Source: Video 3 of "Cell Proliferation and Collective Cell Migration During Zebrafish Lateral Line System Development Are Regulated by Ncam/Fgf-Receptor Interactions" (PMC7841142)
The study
The posterior lateral line is a set of small sense organs along the side of the fish, which develop from a migratory group of cells, the primordium (PrimI). The authors use morpholinos to knock down either of two related cell adhesion molecules, Ncam1a and Ncam1b, and examine how the system develops.

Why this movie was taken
It shows a live, anaesthetised Tg(ClaudinB::lynGFP) embryo injected with the ncam1a-5'UTR morpholino; other videos show uninjected, control-morpholino and ncam1b-morpholino embryos. Single greyscale panel; bright signal is lynGFP, a membrane-targeted GFP that labels the lateral line cells and also some other tissue. PrimI is labelled in the first frame. Widefield imaging, 10x, embryo in agarose, started at 28 hpf, one image every 15 min for 17 h; the printed clock (h:min) runs from 00:00 to 17:00. Scale bar 100 µm. Arrows in the last frame carry no label.

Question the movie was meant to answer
How do the primordium and the developing lateral line behave over time when ncam1a is knocked down?

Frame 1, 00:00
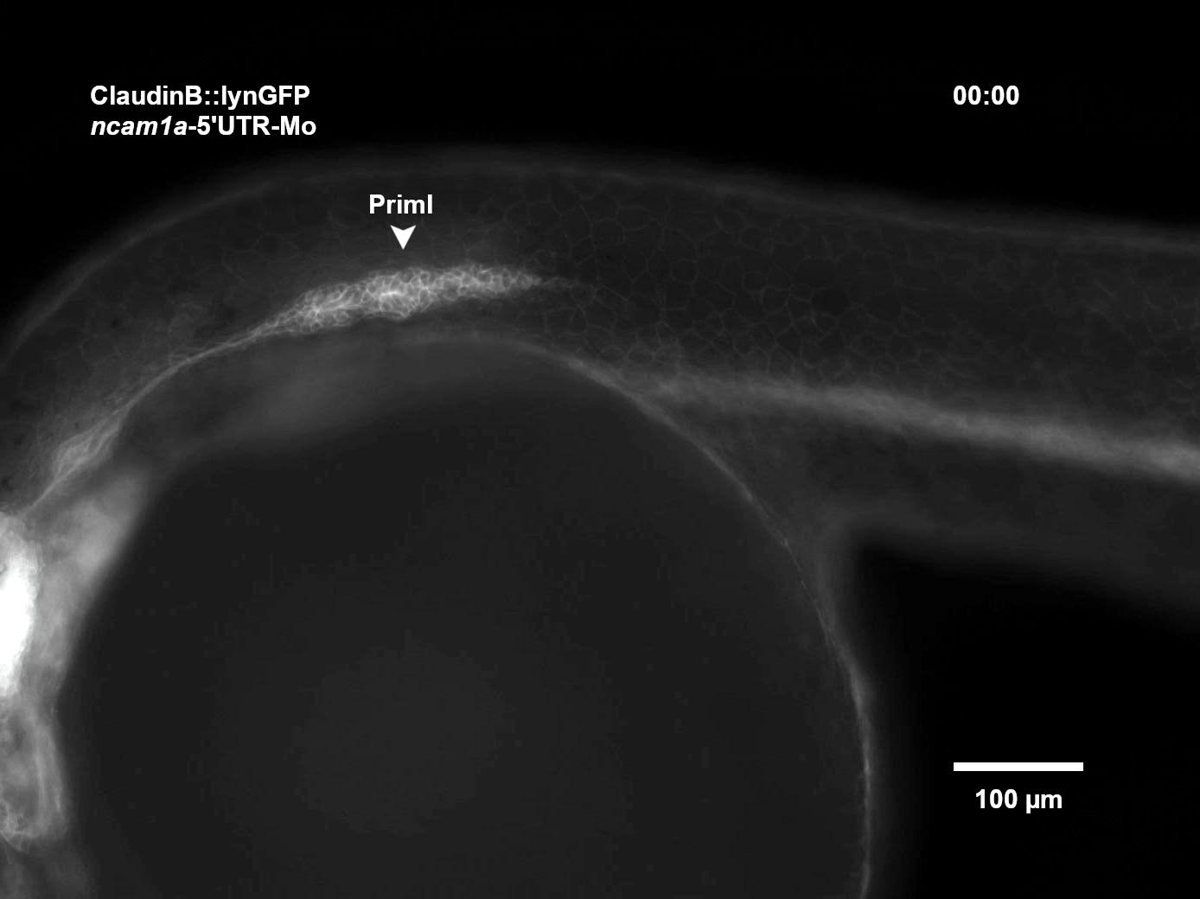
The posterior lateral line primordium, PrimI, is a cohesive group of roughly a hundred epithelial cells that crawls beneath the skin from behind the ear toward the tail. In other work on normal embryos, leading cells follow Cxcl12a through Cxcr4b, while trailing cells, under FGF signalling, gather into rosettes that are left behind as neuromasts, linked by a thread of interneuromast cells. Lateral line axons and glia travel with it. Ncam1a could matter for adhesion within this group, or for its contact with nerve or substrate; the knockdown tests whether migration, cohesion and deposition survive its loss.

At 28 hpf PrimI has formed and lies over the yolk, so it has already left its origin. LynGFP outlines tightly packed cells in an elongated body about 200 µm long, with a tapered front pointing tailward, so early assembly and polarity look broadly intact. A thin labelled strand trails toward the head, reaching a small cluster, probably ganglion or other placode-derived tissue. No separate neuromast is evident along it. The reporter also outlines polygonal skin cells and a trunk band, probably the pronephric duct. One frame cannot show speed, and whether this position is delayed requires the control embryos.

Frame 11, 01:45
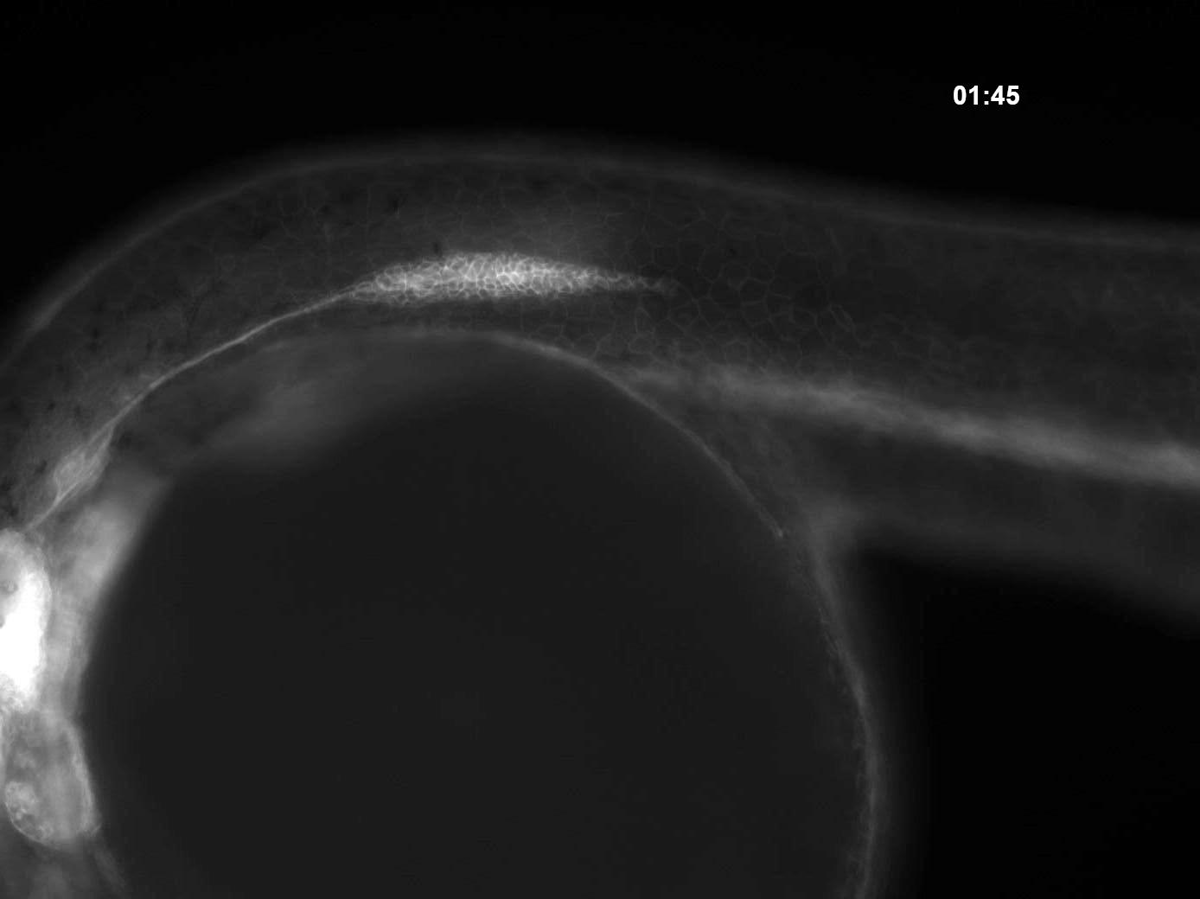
PrimI migrates tailward as one unit. Both its front and rear advance roughly 70–80 µm in 1 h 45 min, about 40–45 µm/h, without an obvious pause. Because the rear keeps up, the body stays compact, so ncam1a knockdown has not disrupted cohesion or directed movement here. Cadherin-based adhesion and Cxcr4b/Cxcr7b guidance probably suffice at this stage. The pace is close to the 0.8 µm/min, about 48 µm/h, given for primordia under intact skin (PMC7688310). In the study's control-morpholino embryo the front moves faster over the first hours, at about 60 µm/h, but one embryo of each kind cannot show whether this one is slow.

The strand behind PrimI lengthens as the gap to the stationary cell cluster widens. That fits a ganglion whose axons and glia are towed along, although trailing epithelial cells could also form it. PrimI has still left no distinct neuromast.

The bright oval structure near the cluster, probably the otic vesicle, shifts slightly tailward, consistent with the head straightening on the trunk or with small embryo drift; either makes the speed approximate.

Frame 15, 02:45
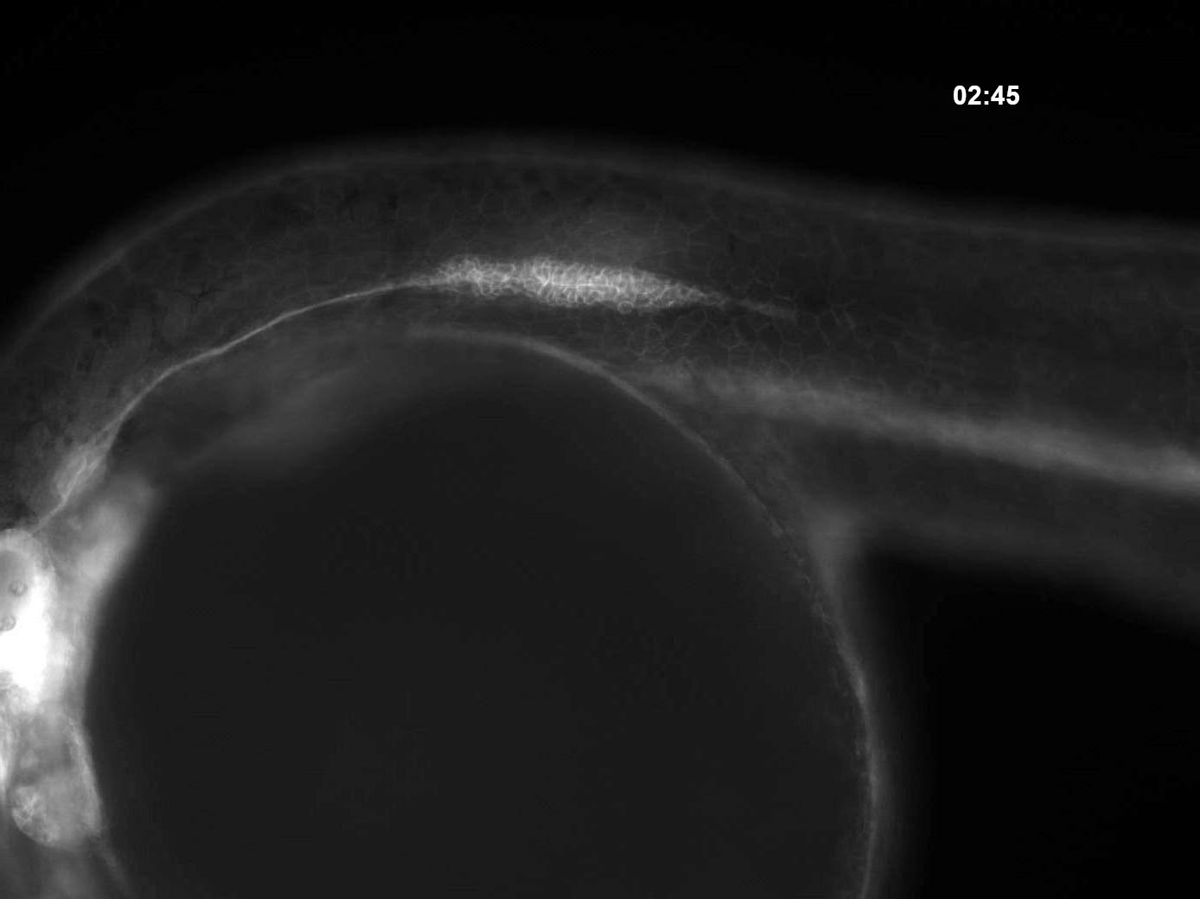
PrimI keeps migrating tailward as one group while its front and rear change shape. The rear moves steadily, roughly 50–60 µm in the hour and somewhat faster than before, but the front tip gains about 90 µm because a faint, narrow extension grows ahead of the compact body. Leading cells have probably stretched out and are protruding along the path. Axons or a tilt of the tip out of focus could also contribute, and membrane label alone cannot separate these. The extension remains continuous with the body, so there is no evidence that leaders have broken away.

Behind, a shallow waist now separates a rounded trailing group from the main mass. This probably marks an assembling proneuromast, in line with FGF-driven rosette formation in normal embryos, but the group still travels with PrimI, so nothing has been deposited. After ncam1a knockdown, the tissue still holds together and keeps its front-to-rear organisation, and the strand to the presumptive ganglion continues to lengthen unbroken.

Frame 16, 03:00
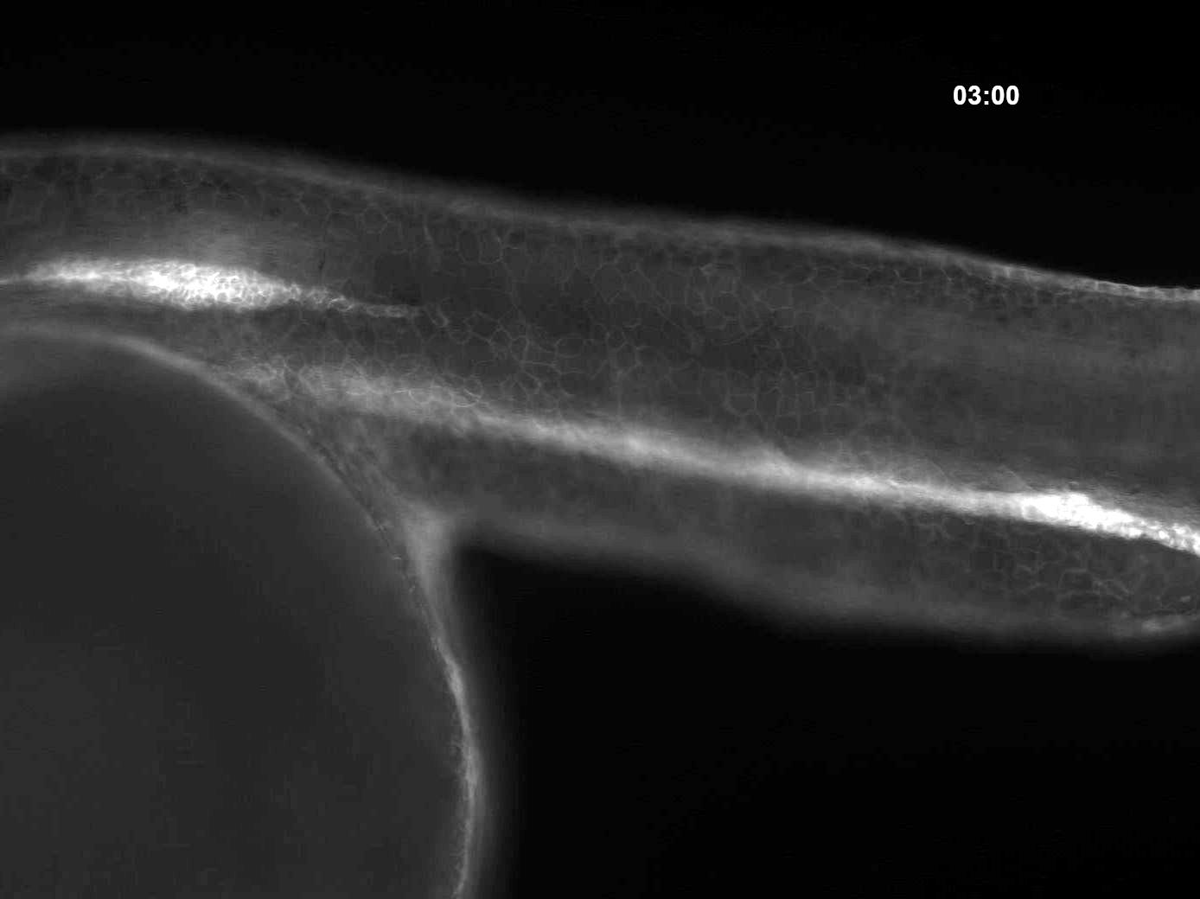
PrimI is still migrating tailward, and its apparent jump toward the head comes only from the field being re-aimed farther along the trunk. Measured against the edge of the yolk, the main mass gains roughly 10–15 µm in 15 minutes. That fits the earlier pace, though it is within the error of aligning the two views.

Small membrane outlines now show within the narrow front extension, so it is probably a file of stretched leading cells still joined to the body, which weakens the suggestion that it is axons alone. Ncam1a knockdown has therefore not visibly detached leaders from followers. The rear is less sharp and near the edge of view, so the fate of the presumptive proneuromast is unclear, and the presumptive ganglion can no longer be followed.

The trunk band can now be traced along the ventral trunk, brightening toward the probable cloacal region. This supports its being the pronephric duct, an epithelium known to express claudin b. No labelled lateral line cells are evident ahead of PrimI.

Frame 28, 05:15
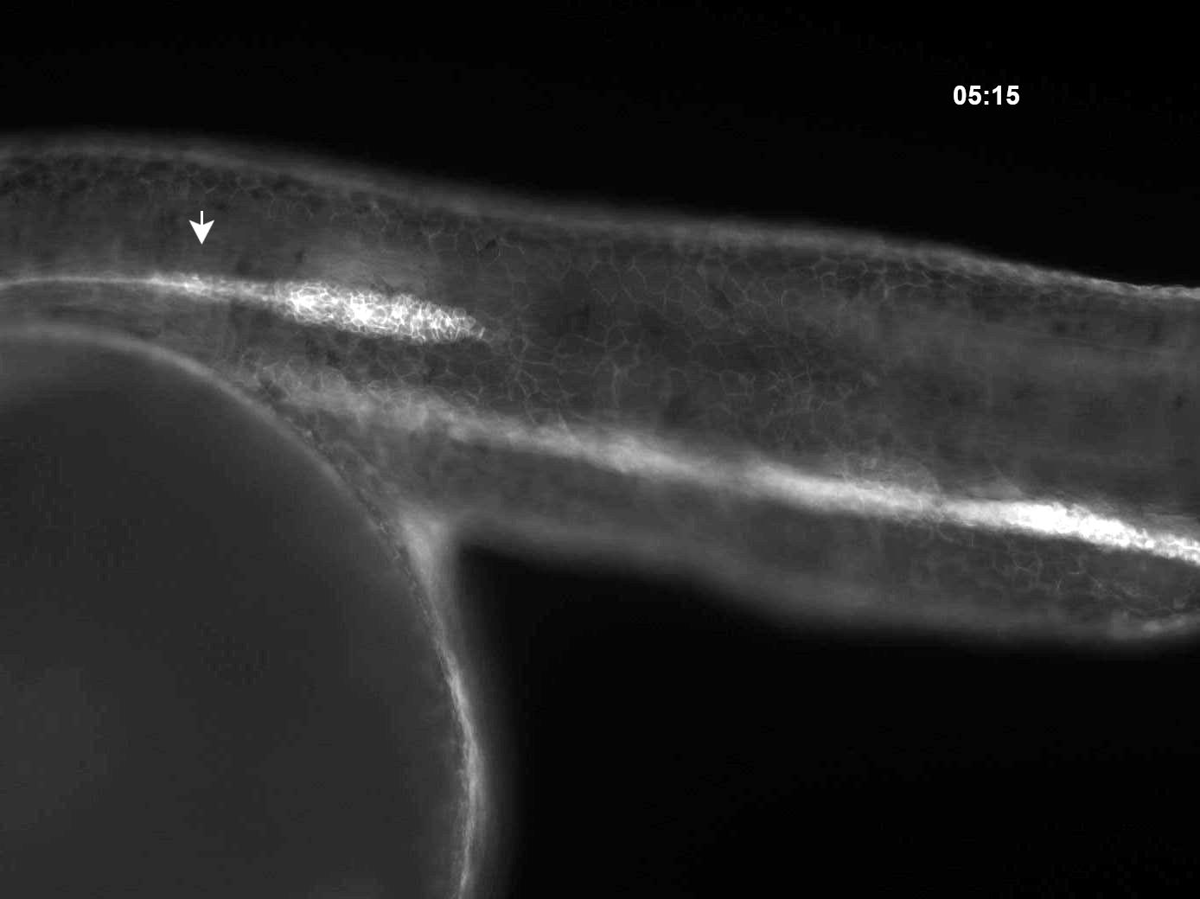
PrimI is starting to leave its first proneuromast behind, although the cluster is not at rest. A small, elongated trailing group, now marked as a proneuromast deposition, is set off by a narrowing neck from about 04:00 and keeps travelling tailward at roughly 45 µm/h. The main group goes faster, near 60 µm/h, so the gap between them is drawn out rather than opened by a sudden stop. In normal embryos each deposition likewise comes from a gradual slowing of rear cells (PMC1847803), with lower guidance-driven motility a likely cause; rosette organisation is not resolved here. A narrow bridge of labelled cells still joins cluster to PrimI, probably future interneuromast cells, with axons or glia possibly contributing.

At the front, the extension's tip barely advances until about 04:30 while the main mass catches up. The extension becomes several cells wide and blends into a blunter front, which then moves on. This supports its being stretched leading cells rather than axons.

Release and cohesion therefore begin as in other embryos after ncam1a knockdown. The first release is marked at 05:00, against 00:45 in the study's control-morpholino embryo, whose PrimI started no farther tailward; the group here also looks thinner. One embryo of each kind cannot assign that difference to ncam1a.

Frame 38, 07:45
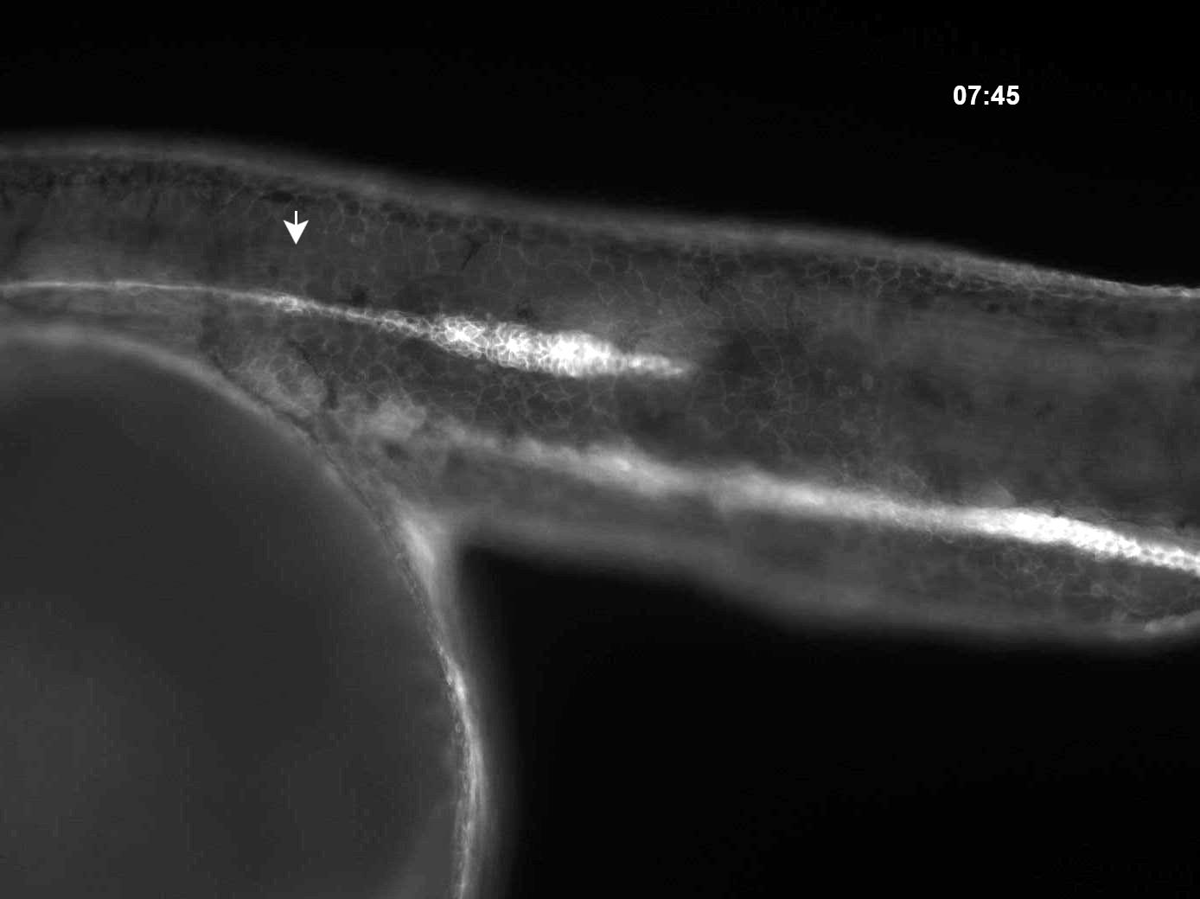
The first proneuromast has still not settled; it keeps creeping tailward while PrimI pulls ahead. The cluster moves about 80 µm, a little over half the distance of PrimI's rear. It changes from an elongated group to a knot of perhaps a few cells, and the strand joining it to PrimI lengthens unbroken, with cell outlines visible along it. Its cells are probably still partly motile or towed, and some string out into the strand or rejoin PrimI; loss of focus could add to the shrinkage. Continued creeping is not by itself a defect: in the study's uninjected and control-morpholino embryos, clusters also travel on for hours after a neck forms. What stands out is how little remains, since the control-morpholino embryo's first cluster stays a plump, compact group. Weakened cohesion after ncam1a knockdown is one possible reason, and normal variation another.

PrimI stays whole and repeats its extend-and-catch-up cycle. A thin front process advances until about 06:30, then holds while cells fill it and the rear closes up. Both ends then move faster in the last half hour. Leading-cell protrusion and follower traction therefore remain coupled.

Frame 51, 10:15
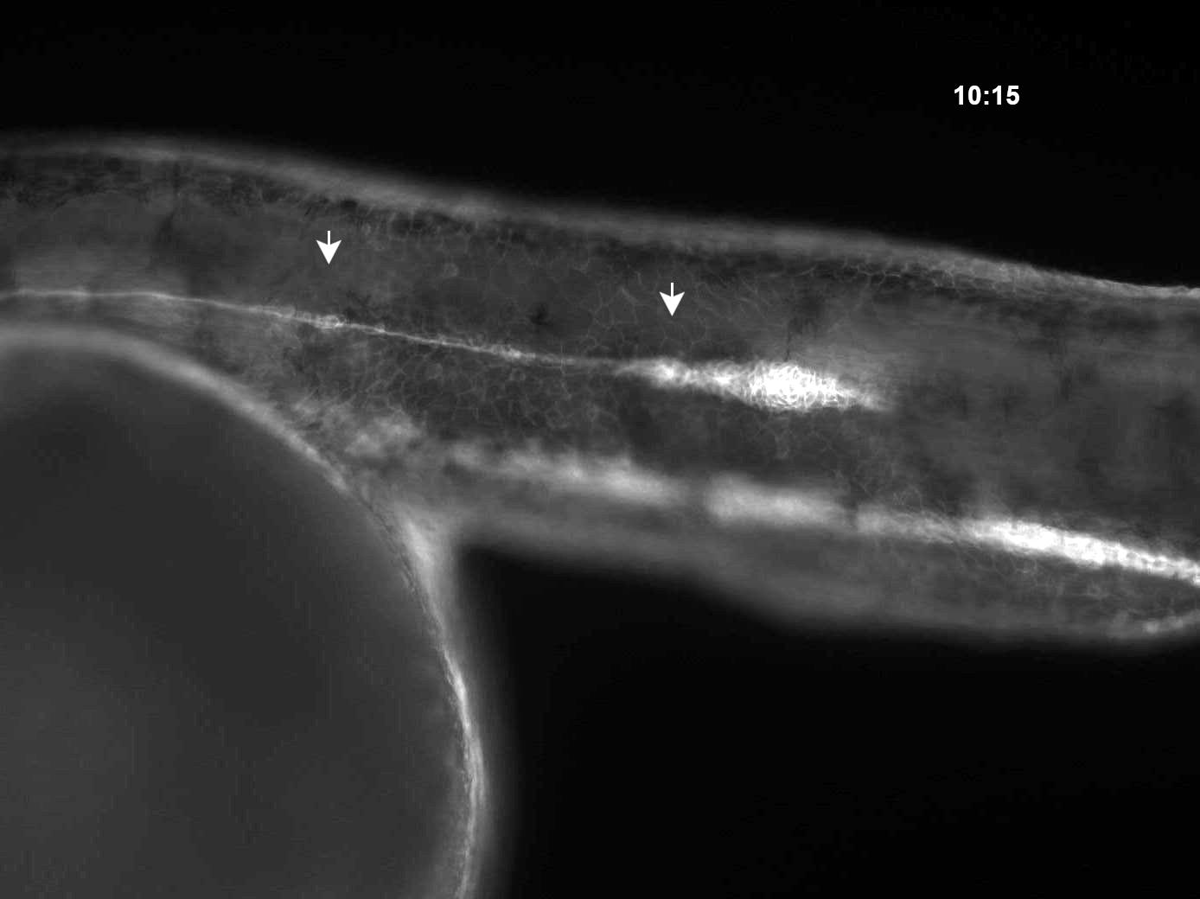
The first proneuromast has now settled, so deposition completes after ncam1a knockdown, late and from few cells. The cluster creeps tailward until about 08:45, nearly stops by 09:30 and then holds its place, about four hours after its release began. The control-morpholino embryo's first cluster takes a similar time to slow down but settles near 05:00, so the delay here lies in when release starts rather than in how long settling takes. The cluster remains a tiny knot rather than an obvious rosette.

PrimI moves on with a steady rear, while its front advances, stalls and turns blunt around 09:30, then tapers and advances again: another extend-and-catch-up cycle. It leaves a thin strand carrying a small swelling that also drifts tailward, probably a few interneuromast cells still partly motile.

By 10:00 a second trailing group, marked as a deposition, is narrowing off; in the last 15 minutes it falls behind the thick leading mass, though a broad cellular bridge still joins them. Serial release therefore persists. Falling guidance-driven motility in rear cells could explain the slowing, while weak cohesion might limit cluster size; neither is reported by the membrane label.

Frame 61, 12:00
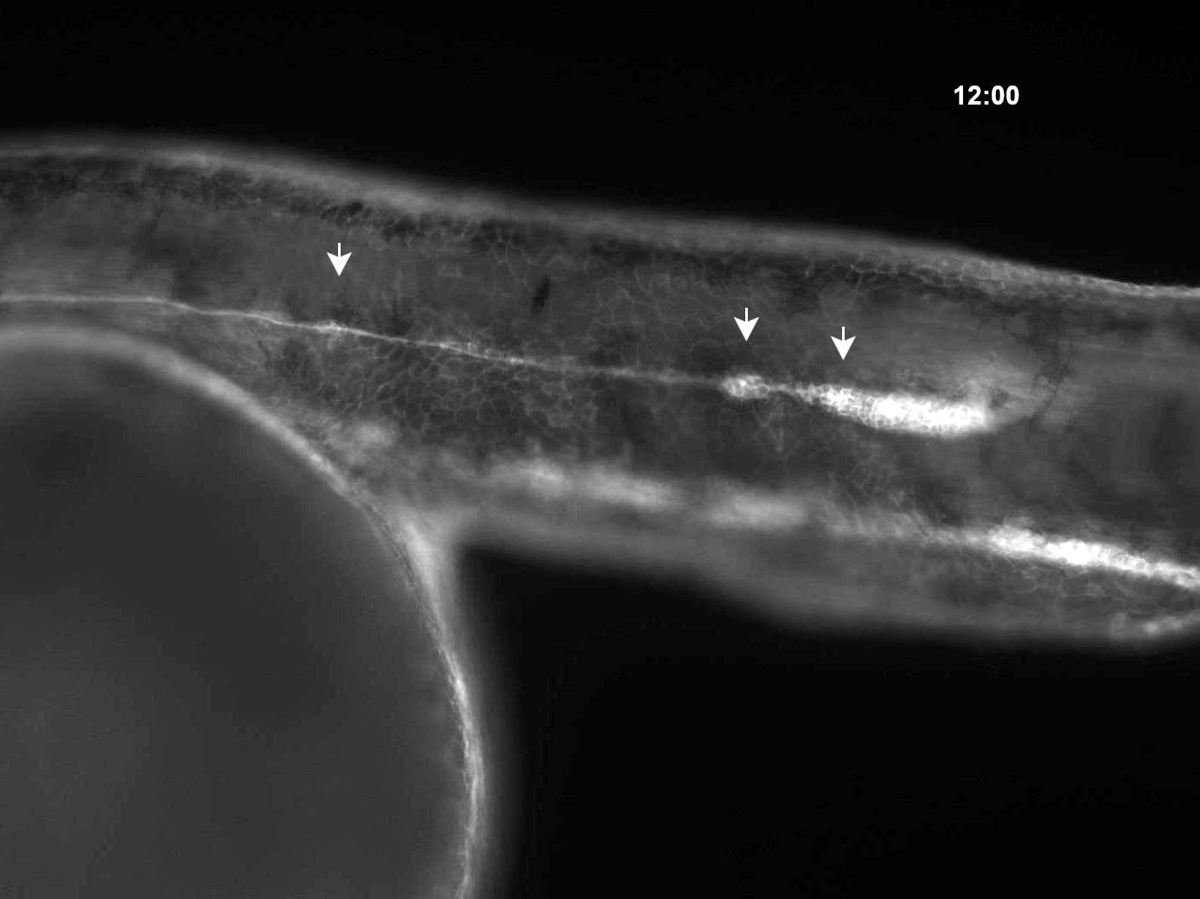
PrimI is releasing its second proneuromast and already preparing a third. The second cluster narrows from a broad-bridged tail into a small rounded knot on a thin neck. It keeps travelling until about 11:30 and then slows sharply while PrimI pulls ahead, repeating the gradual release of the first, which stays parked. At 12:00 it is nearly at rest, so final settling is not yet shown.

By 11:30 a waist also sets off the next trailing cells, marked as a deposition at 11:45, but they still move with PrimI through a broad cellular bridge. This group lies only about 80 µm ahead of the second, far less than the gap between the first two. Because it has not been shed, that closeness is not yet a spacing between organs.

The main mass becomes longer and thinner. Its tapered front advances fastest until 11:00, then slows and turns blunt. The faint curved brightness dorsal to the tip at 11:45 carries muscle-fibre striations, bends along a probable somite boundary and is interrupted by dark, branched pigment cells, so it is most likely PrimI's light scattered by underlying muscle rather than a protrusion, and gives no evidence of misguidance. Continued shedding may be shrinking PrimI, but one embryo cannot show whether ncam1a loss accelerates that.

